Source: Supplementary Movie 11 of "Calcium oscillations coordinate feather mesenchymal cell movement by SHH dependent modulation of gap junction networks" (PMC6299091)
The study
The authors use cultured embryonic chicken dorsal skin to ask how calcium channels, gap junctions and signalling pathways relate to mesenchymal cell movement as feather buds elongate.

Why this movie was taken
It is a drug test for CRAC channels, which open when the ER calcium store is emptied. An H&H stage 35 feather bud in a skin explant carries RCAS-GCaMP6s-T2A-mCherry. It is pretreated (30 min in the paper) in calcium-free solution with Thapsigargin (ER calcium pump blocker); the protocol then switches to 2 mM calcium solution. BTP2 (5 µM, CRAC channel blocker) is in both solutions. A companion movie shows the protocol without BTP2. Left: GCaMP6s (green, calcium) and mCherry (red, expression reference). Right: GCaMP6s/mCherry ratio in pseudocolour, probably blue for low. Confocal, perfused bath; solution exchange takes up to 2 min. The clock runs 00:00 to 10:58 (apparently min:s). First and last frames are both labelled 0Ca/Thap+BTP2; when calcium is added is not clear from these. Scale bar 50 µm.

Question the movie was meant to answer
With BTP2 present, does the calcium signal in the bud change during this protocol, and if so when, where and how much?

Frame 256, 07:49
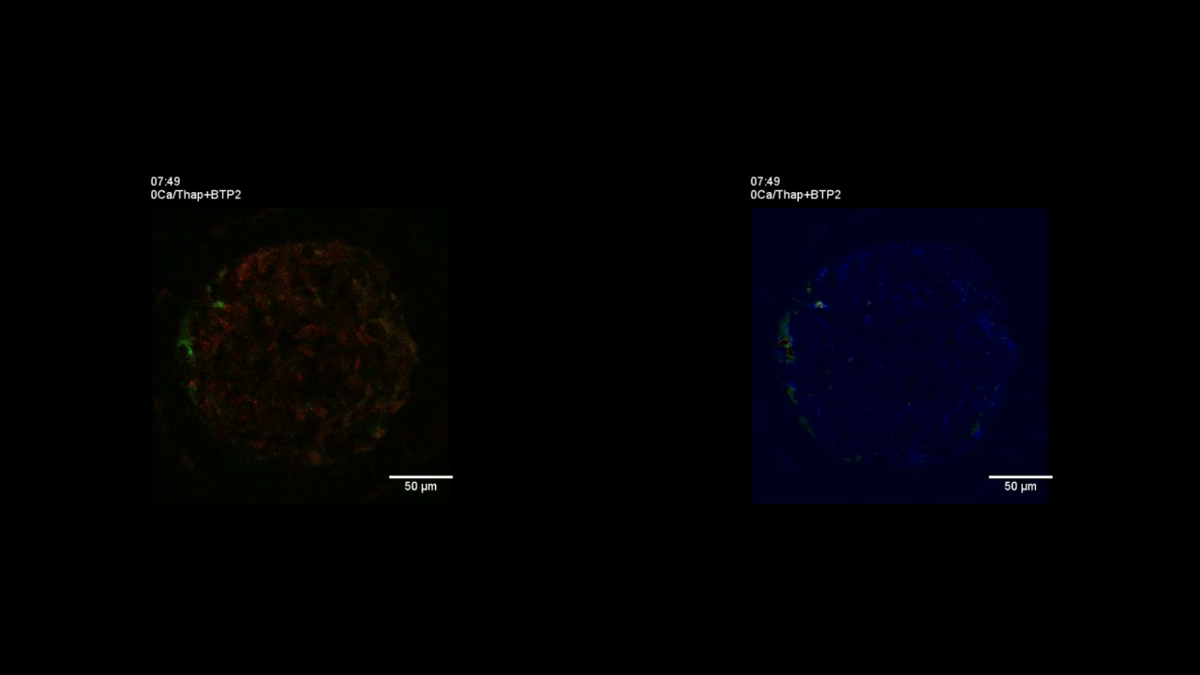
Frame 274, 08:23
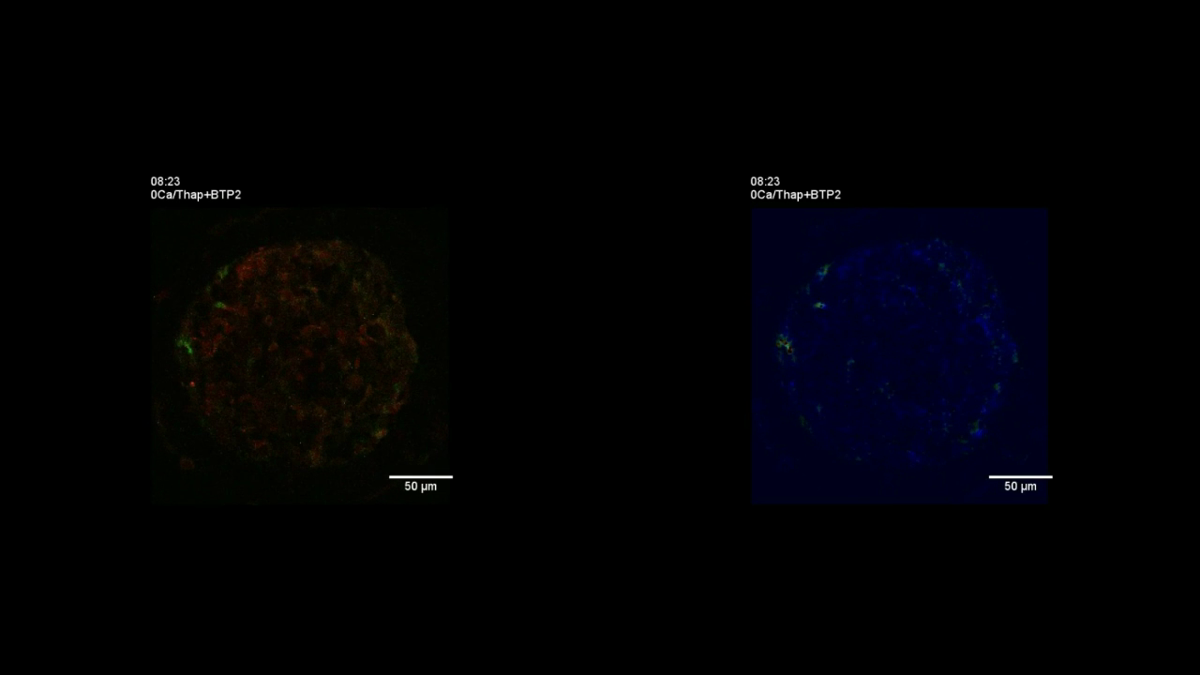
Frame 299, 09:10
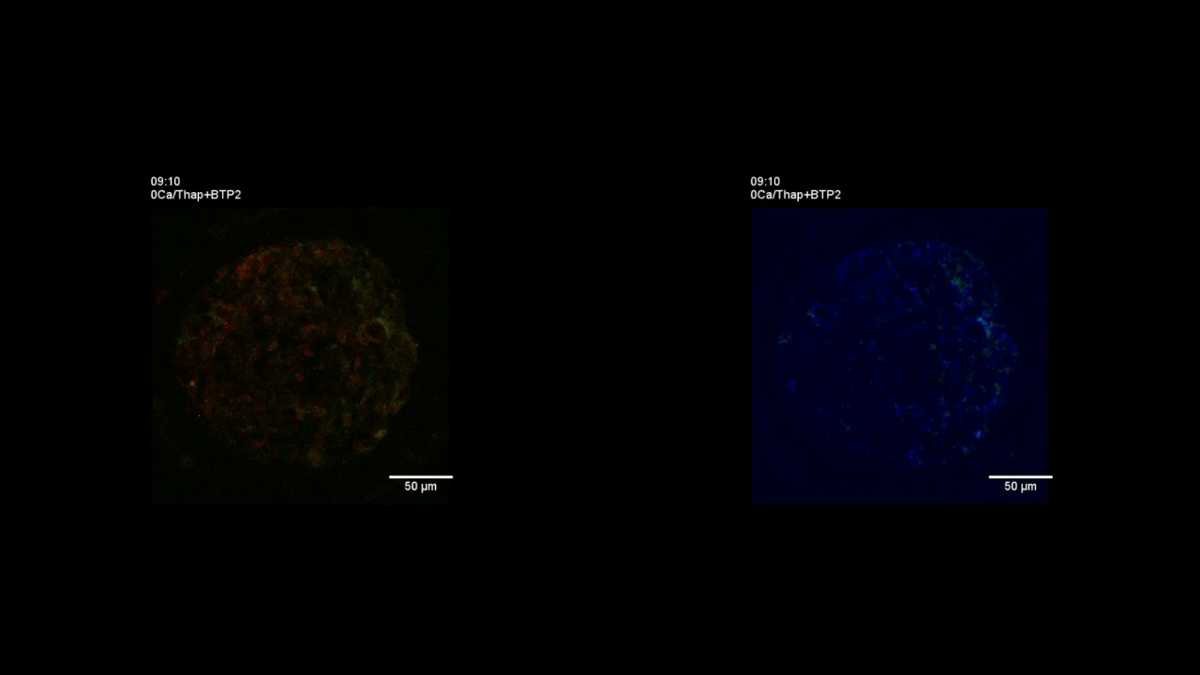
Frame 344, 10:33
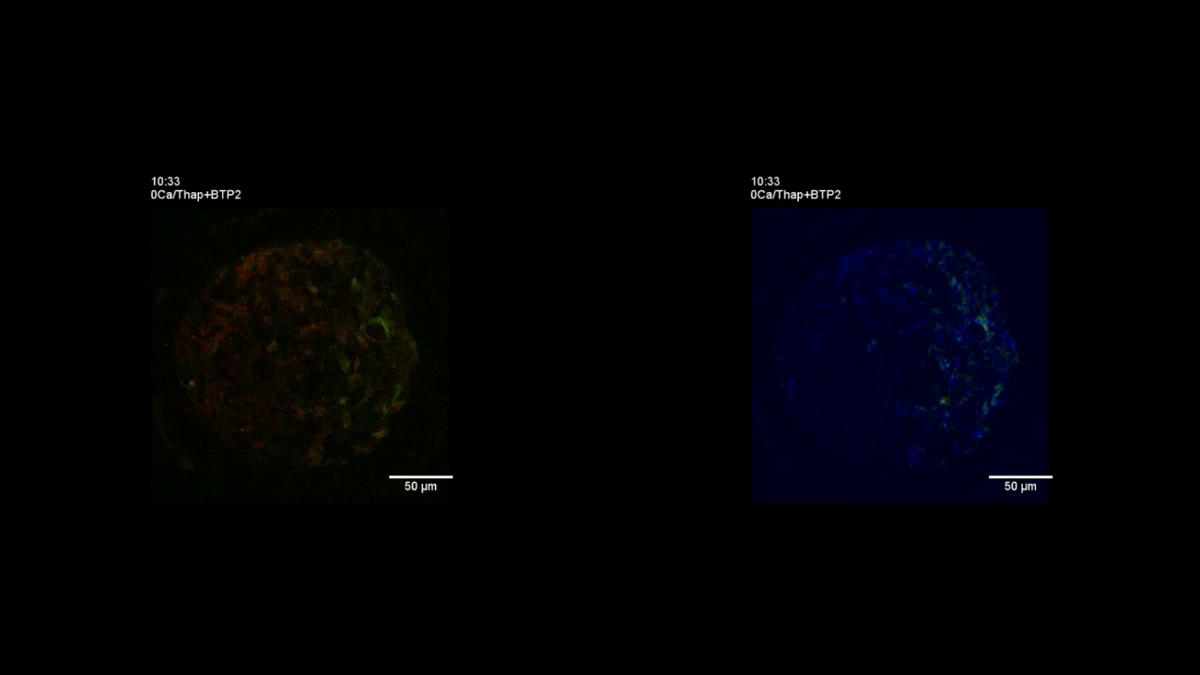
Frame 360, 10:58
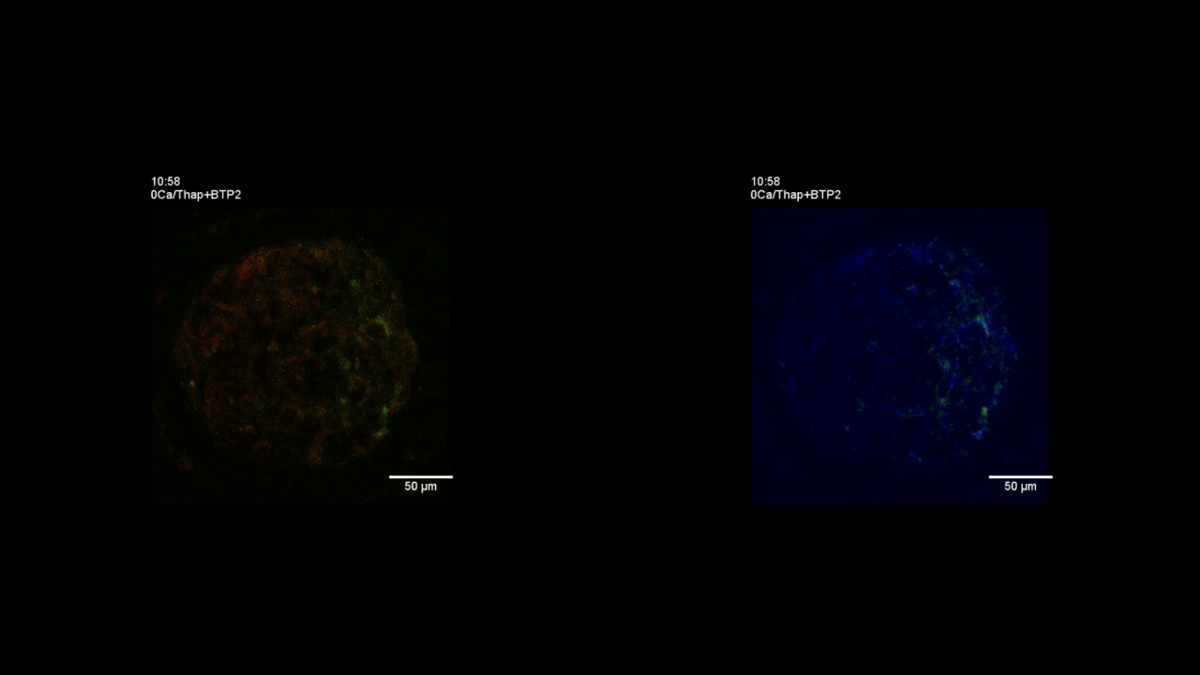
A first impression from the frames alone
With BTP2 present, the second side keeps raising calcium for three minutes after the calcium-free label returns, while the first flank recovers. Seen: the second side is low-level speckle near 08:00, rises to about 3 times baseline by 10:00-10:28, extends inward in patches, and plateaus at 10:58. The first flank meanwhile falls from about 4.5 to 1.7 times baseline, so the side with high calcium swaps. According to the notes, the companion bud without BTP2 falls from about 08:25. Inference: a single entry route that follows bath calcium should not give opposite trends in one bud. Calcium trapped in tissue, undepleted stores, weak export, regional differences in BTP2-resistant entry, or a slow relay between cells are possible. The swap could also follow the bud's anterior-posterior axis, but orientation is not marked. Focus drift is the main technical risk.

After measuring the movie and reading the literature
Late calcium rise under BTP2, perhaps delayed washout
In one feather bud given a CRAC-channel blocker, calcium signal kept rising in most of the bud for about three minutes after the label returned to calcium-free solution while a thin strip on one side recovered; slow and uneven solution exchange is a likely but untested cause.

What is untested comes first: the cause. Flow direction, bud orientation and solution arrival were not recorded, there is no z-stack, and this is one bud in the only BTP2 movie.

Seen: after the label returns to 0Ca/Thap+BTP2 (frame 232), the right side keeps gaining calcium signal. Its rim goes from 1.8 times baseline at 467 s to 3.0 at 652 s while the left rim falls from 5.3 to 1.95. In the right two-fifths, 93-97% of 108 blocks rise; in the left fifth, 53% of 36 fall. Green rises about threefold with red and background nearly steady, so focus is an unlikely main cause, though the red pattern decorrelates most on the right. The first reader's account needs trimming: top, bottom and centre also rise, the strong fall is a thin left margin, and the climb starts at ~400-430 s rather than 8:00.

The reader's inference, that one entry route following bath calcium cannot give opposite trends, assumes the label marks when tissue sees the solution. It does not: calcium appears ~240 s after the 2Ca label with and without BTP2, and two of two unblocked KCl explants peak after their KCl label disappears. Without BTP2 the right side also clears last, at three depths; an H&H 34 KCl bud agrees. Slow perfusion, EGTA and thick tissue are documented. Late, uneven washout acting on a small residual influx is thus my best reading, ~60%.

Several measurements go against it. In the control the left does not rise first. The BTP2 right side peaks ~210 s after the label, twice the control's ~107 s, although exchange is said to finish within 2 min. Two KCl movies show essentially no side difference. A simple model driven by the control needs far slower clearance on the right than on the left. Onset times running left, centre, right leave a relay possible, although the right side half-rises from its own rim inward. Slower export, resistant entry and a relay therefore remain open.

The paper half-reports it. Fig. 2j plots this bud's ratio still rising in 0Ca, ~0.25 to ~0.55, matching my trace, but text and panels do not show the side difference. In Fig. 2k about one of three BTP2 buds barely responds. Small influx under BTP2 is known (PMC4353302). What is new is one bud's spatial pattern, useful mainly as a caution about reading solution labels as exposure times.

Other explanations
1. Slower export on the right or in deep cells alone, ~13%. For: the model needs very different clearance on the two sides; the control also clears last on the right. Against: no direct measure; inseparable from washout here.
2. Relay or wave from the left flank, ~8%. For: 15% times run left 379, centre 414, right 427 s, and left-side half-times run inward 392, 407, 412 s. Against: the right side half-rises from its own rim inward (484, 504, 546 s), and the 30-50 um zone on the right is last. Not excluded. My earlier statement that the rims start before a front crosses the centre was wrong.
3. Regional BTP2-resistant entry along the anterior-posterior axis, ~8%. For: posterior-distal Connexin-43 and similar STIM1 pattern reported. Against: orientation unmarked; still needs calcium outside after the switch.
4. Focus drift, shape change or bleaching as main cause, ~5%. For: red decorrelates most on the right (0.77). Against: green up ~3x with red and background nearly constant.
5. Release from undepleted stores, ~3%. Thapsigargin pretreatment argues against; not tested.
Remaining ~3%: something else.

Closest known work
Nearest: PMC6299091 (opened; source). Same bud, whole-bud late rise plotted. Left as new: only the spatial detail, a rising right and centre with a falling left margin.
PMC4353302 (opened, passages): single sinoatrial node cells, calcium re-addition gives only a small influx with BTP-2. Same incomplete block; no tissue pattern or late rise in the passages read.
PMC5742109 (opened, passages): YM-58483 (BTP2) attenuates thapsigargin-induced entry in DRG neurons; some entry remains after Orai1/3 knockdown. No spatial pattern.
PMC11161087 (opened by keyword): no match for BTP2, GCaMP or CRAC.
PMC10025536 (not opened): keratinocyte TRPC1 in store-operated entry, a lead only.
Five searches found no report of a late side-swapped rise under BTP2; the search covers titles and abstracts only.

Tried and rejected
- Second onset at 8:00: rejected; continuous climb from ~400-430 s.
- Strict two-sided swap: reduced to a gradient with a falling left margin.
- Drift or focus as sole cause: unlikely, not excluded as a contributor.
- Delivery alone with equal clearance: not supported by the model.
- Relay from the left: first rejected on a misreading of onset order; on checking a check it is not excluded.
- Movie 6: late peak ~475 s, does not clear, no side difference, may contain an artefact; Movie 8: mask covers part of one rim, weak signal. Neither is a washout control.
- In a check the control and Movie 4 masks cover only the brightest connected part; full-sector control values in a check and strips in a check give the same left-before-right clearing. Movie 4 has no such second check beyond the frames.
- The a check script stopped on a control sector before its maps; the printed main-movie values are complete, the control's are complete except the top and bottom 30-50 um sectors.

